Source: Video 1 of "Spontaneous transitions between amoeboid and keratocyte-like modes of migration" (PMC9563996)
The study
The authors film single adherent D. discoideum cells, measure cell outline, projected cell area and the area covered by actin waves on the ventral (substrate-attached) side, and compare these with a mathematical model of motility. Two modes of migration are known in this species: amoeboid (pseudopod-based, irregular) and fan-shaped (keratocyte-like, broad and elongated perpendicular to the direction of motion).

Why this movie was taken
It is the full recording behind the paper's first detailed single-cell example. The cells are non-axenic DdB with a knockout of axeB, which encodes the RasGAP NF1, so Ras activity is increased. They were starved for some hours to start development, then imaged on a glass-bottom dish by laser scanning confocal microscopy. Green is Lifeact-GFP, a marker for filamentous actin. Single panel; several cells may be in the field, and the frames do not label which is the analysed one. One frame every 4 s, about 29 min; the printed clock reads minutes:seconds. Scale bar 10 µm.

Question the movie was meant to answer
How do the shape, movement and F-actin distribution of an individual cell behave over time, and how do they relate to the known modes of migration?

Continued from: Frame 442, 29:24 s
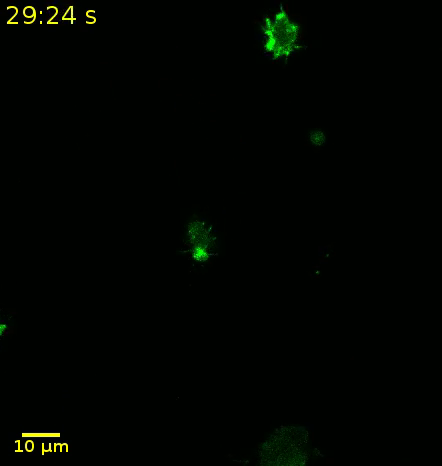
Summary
The amoeba crawls by assembling F-actin at its margin and underside while its rear retracts. Excitable Ras/PIP3 signalling, probably prolonged without NF1, could drive the assembly, and myosin II the retraction, but Lifeact-GFP shows neither directly. Until about 01:24 the cell makes small, rival actin sites that last seconds and hardly moves. One of those sites then grows into the first ventral wave, which covers most of the footprint from about 02:30 to 06:10, thinning and refilling once, and carries the cell about 30 µm before collapsing. Small rival sites follow, including the broad but short-lived pseudopod at 07:24. A second wave, from about 08:40, lasts some 15 minutes and sustains travel at roughly 7–12 µm/min from 09:52, first nearly straight and then turning through more than 90°. Shape fluctuates throughout: the cell is broader across its path at 12:16, 14:44, 17:48 and 23:16, but rounded or elongated in between. This wave breaks down from about 23:52, leaving a narrow, amoeboid cell by 25:44. A third wave, from about 26:30, collapses within two minutes. The cell then lifts and merges separate contacts, with a single actin knob at 29:24. In the last half minute F-actin spreads again under an enlarging, multi-lobed footprint, probably the start of another wave.

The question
The movie answers partly: clearly for mode switching, less so for its cause. One cell alternates between amoeboid behaviour, with local F-actin (00:20–01:24, 06:28–08:30, 25:08–26:16, 28:52–29:24), and wave-driven spreading and travel, with F-actin under most of the cell (about 02:30–06:10, 08:40–24:20, 26:40–28:20). Within the long wave the cell is clearly wider across its path than along it only about a quarter of the time, so the two modes look like transient states with intermediates. Extensive F-actin accompanies larger footprints (about 150–220 µm², against 50–110 µm² in most amoeboid frames) and the longest persistent travel, but shape varies while travel continues. The cell is not identified as the analysed one, there is no NF1-positive control, and the ventral plane misses raised membrane.

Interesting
The neighbouring cell keeps a strongly actin-rimmed footprint from about 22:04 to 26:04 yet shifts only about 2 µm; when its F-actin moves to one side after 26:20, it moves about 6 µm. Actin asymmetry may matter more than coverage for movement. I am fairly sure of the behaviour but unsure of the cause. Imaging Ras, PIP3 and myosin II together, with local optogenetic Ras activation, would test it.

Ring-like outlines and hollows (00:44, 01:56, 09:12, 26:16) may be macropinocytic cups. Those at 01:56 and 26:16 sit in actin patches that then spread into ventral waves, so a cup-like patch might seed a wave. Cups and basal waves are known to share PIP3 patches ringed by SCAR/WAVE (PMC5154761). My confidence is low to moderate, because curved pseudopods look similar in one plane. Fluorescent dextran uptake with z-stacks would show whether the rings close into vesicles.

Separate contacts appear within seconds and then join (25:08–25:44, 29:04–29:24), suggesting that the cell bridges above the glass and that amoeboid phases involve weaker adhesion. Bridging is likely; the adhesion change is a guess. Reflection interference or TIRF imaging alongside a volume marker would test both, and would show how far ventral signal underestimates cell area.

